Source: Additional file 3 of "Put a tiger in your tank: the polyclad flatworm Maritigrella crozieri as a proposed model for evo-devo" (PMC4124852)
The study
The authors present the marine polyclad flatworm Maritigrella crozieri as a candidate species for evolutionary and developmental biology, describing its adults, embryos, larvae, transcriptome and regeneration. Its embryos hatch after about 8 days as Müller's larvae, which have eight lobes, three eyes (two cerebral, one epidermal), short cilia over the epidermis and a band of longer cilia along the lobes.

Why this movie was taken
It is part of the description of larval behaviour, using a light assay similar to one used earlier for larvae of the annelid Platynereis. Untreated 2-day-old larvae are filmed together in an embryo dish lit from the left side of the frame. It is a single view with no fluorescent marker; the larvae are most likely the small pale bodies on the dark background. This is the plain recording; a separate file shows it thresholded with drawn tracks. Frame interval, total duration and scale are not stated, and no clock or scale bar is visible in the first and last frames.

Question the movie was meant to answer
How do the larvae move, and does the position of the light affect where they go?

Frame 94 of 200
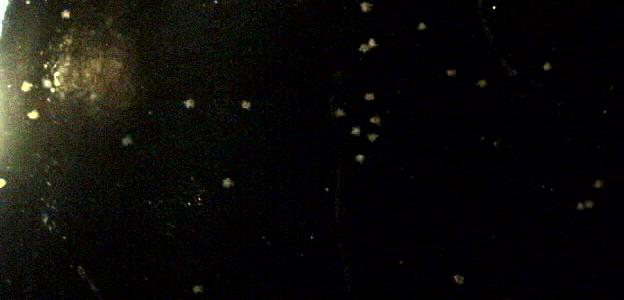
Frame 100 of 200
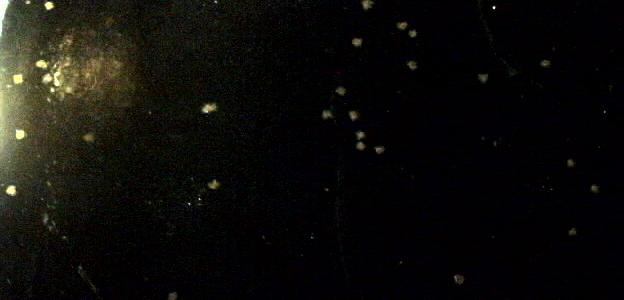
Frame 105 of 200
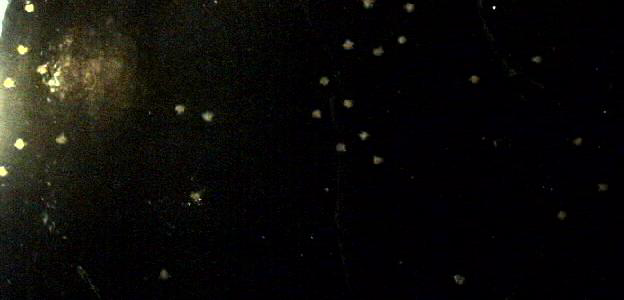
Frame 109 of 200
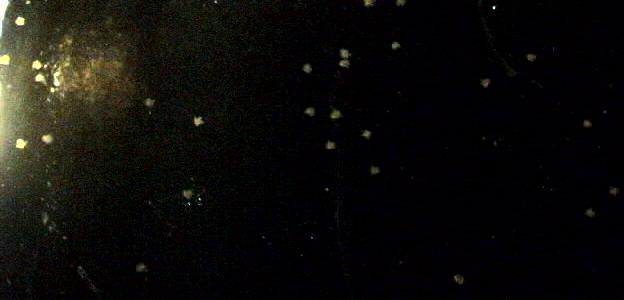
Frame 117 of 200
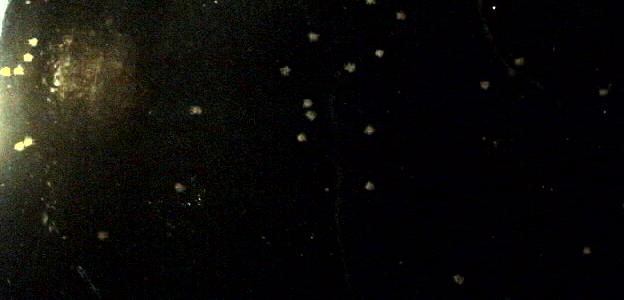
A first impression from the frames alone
Loops take longer late in the movie but stay about the same size. Followed by eye, one larva at the lit edge closes a small loop in about 14 frames (91-105). A lamp-side larva circles in roughly 27 frames (114-143). Mid-dish larvae then circle in about 32 frames (two rounds, 137-200), about 46 frames (154-200) and over 60 frames (131-200). The full loops are all about two to four body widths across. So the late slowing may stretch the same path in time rather than change its shape. That is expected if thrust and turning fall together: at low Reynolds number, path geometry does not depend on how fast the cilia beat. Tilting toward vertical swimming, which the notes also offered, would lower horizontal speed without lengthening the turn period. A change in recording interval would give the same result. The fast circler used against that left near frame 130, and no equally fast swimmer is obvious after about 143, so the artefact is not excluded.

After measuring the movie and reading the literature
Larval loops show no detectable late lengthening
Flatworm larvae slow down during this light test, but when every loop is counted, late loops are not detectably longer than early ones, so the idea that slow larvae simply retrace a same-sized path more slowly is not supported.

Beat frequency, depth and real time were not recorded, so no cause of the slowing can be tested here. What can be tested is whether loops lengthen, and whether a larva's turning follows its speed.

Larvae of the flatworm Maritigrella crozieri swim in a helix towards a lamp at the left. The first reader proposed that late in the movie circling larvae take longer over loops of the same size.

The circling is real: 4 of the 5 listed loops match automatic tracks, from about 12 to 58 frames. Slowing is real too: 9 of 10 larvae followed through both periods slowed, and mid-dish speed fell from 5.7 to 0.9 pixels per frame.

The trend is not seen once all loops are counted. Across 19 closed loops neither period nor diameter changes with time (rho 0.02 and 0.06). Across 34 full turns in 23 larvae the median period is 25.5, 25.5 and 26 frames in three bins. One larva makes a 33-frame loop at frames 38-71, another a 16-frame loop at 176-192. The test finds a threefold rise in every run and a twofold rise in about 77%, but misses most 1.5-fold rises. From frame 90 on, ten closed loops lean the reader's way without reaching significance (rho 0.47, p=0.17), while 18 turns do not.

If slower swimming merely stretched a fixed path, log period should fall with log speed at slope -1 within a larva. Six larvae that turned repeatedly gave -0.08 (CI -0.67 to 0.28), against -1.20 for synthetic fixed-path loops. This is thin evidence: individual slopes run from -1.75 to 1.11, and only three larvae changed speed enough to be informative. All three fall short of -1, but one is clipped by the frame edge. The rule is disfavoured in those three larvae rather than disproved for the dish.

A changed recording interval is unlikely, because there is no shared step and fast swimmers persist after frame 143; a gradual change cannot be excluded. Larvae leaving at the lamp also thin the fast end of the sample.

The loops may be helical swimming seen end-on. Both senses occur and 5 of 6 repeat turners keep one, though one switched. This is inference.

The paper reports right-handed helical swimming towards light, not loop timing or slowing. The proposed rule is already known in Tetrahymena. No second larval recording exists. The finding is best read as a small, selected set of loops.

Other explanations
1. Geometry-preserving slowing (first reader). For: over 19 closed loops period falls with speed (log slope -0.81) and diameter changes weakly (0.27, p=0.17), but speed is path/period, so part of this is arithmetic; over 34 turns the slope is +0.15. Individual slopes of -0.69 and -1.75 in tracks 24 and 36. Against: no overall trend; 3 of 3 larvae with a usable speed range fall short of -1. About 10%.
2. Changed recording interval near f137-145. Against: no single shared step in speed (median before/after ratios 0.82-1.15 throughout); slowing is gradual from about f50; swimmers of 4.1-4.9 px/frame peak after f143 in 5 larvae; track 72 keeps 16-17 frames per turn through f120-171. For: ratios are mostly below 1, and with no clock a gradual change cannot be excluded. About 5%.
3. Tilt towards vertical swimming. For: horizontal speed can fall at unchanged period; turning rate rises as projected speed falls (slope -0.76, CI -1.05 to -0.43), although sharp low-speed turns and pauses would do the same. Not separable without depth. As a contributor to slowing about 45%.
4. Faster larvae reach the lamp and leave. For: detections fall from about 40 to 15. Against as a full account: 9 of 10 individuals slow.

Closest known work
Nearest: PMC8531007 (opened). Tetrahymena helical pitch is robust to forward velocity, and forward and revolving velocities are tightly coupled. Same: the very rule the reader proposed. Differs: a protist tracked in 3D. What would be left as new is only whether a Müller's larva follows it; our three informative larvae suggest not, without settling it.
PMC2876153 (opened): this species is positively phototactic and swims in a right-handed helix. No loop timing in passages read.
PMC3995986 (opened): reviews age- and intensity-dependent phototaxis in this species; no loops or slowing in passages read.
PMC11412693 (opened): Platynereis larvae swim narrower helices under pressure, so helix shape can change with state.
PMC3867405 (opened): snail larval speed does not follow ciliary beat frequency.
PMC8187229 (opened): theory linking helix radius and pitch to speed and circling frequency.

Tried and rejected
Sinusoid fits gave a within-larva period-speed slope of 0.06 and passed synthetics, but on real tracks best period grew with window (29, 38, 50 frames for windows 40, 60, 80), the mark of slow wandering; discarded. Windowed turning rate is confounded by tilt and sharp turns. Background-noise correlation is flat but barely sensitive to frame interval in compressed video. Track checks: spot-checked frames kept a larva under the mark for tracks 64 and 30; tracks 36 and 25 pass close to neighbours, so an identity swap is possible. Dropping 36, 64 and 72 leaves 3 larvae, slope -0.18. An area floor removes the smallest closed loops, and the turn finder is capped at 65 frames, which hides any longer turns.

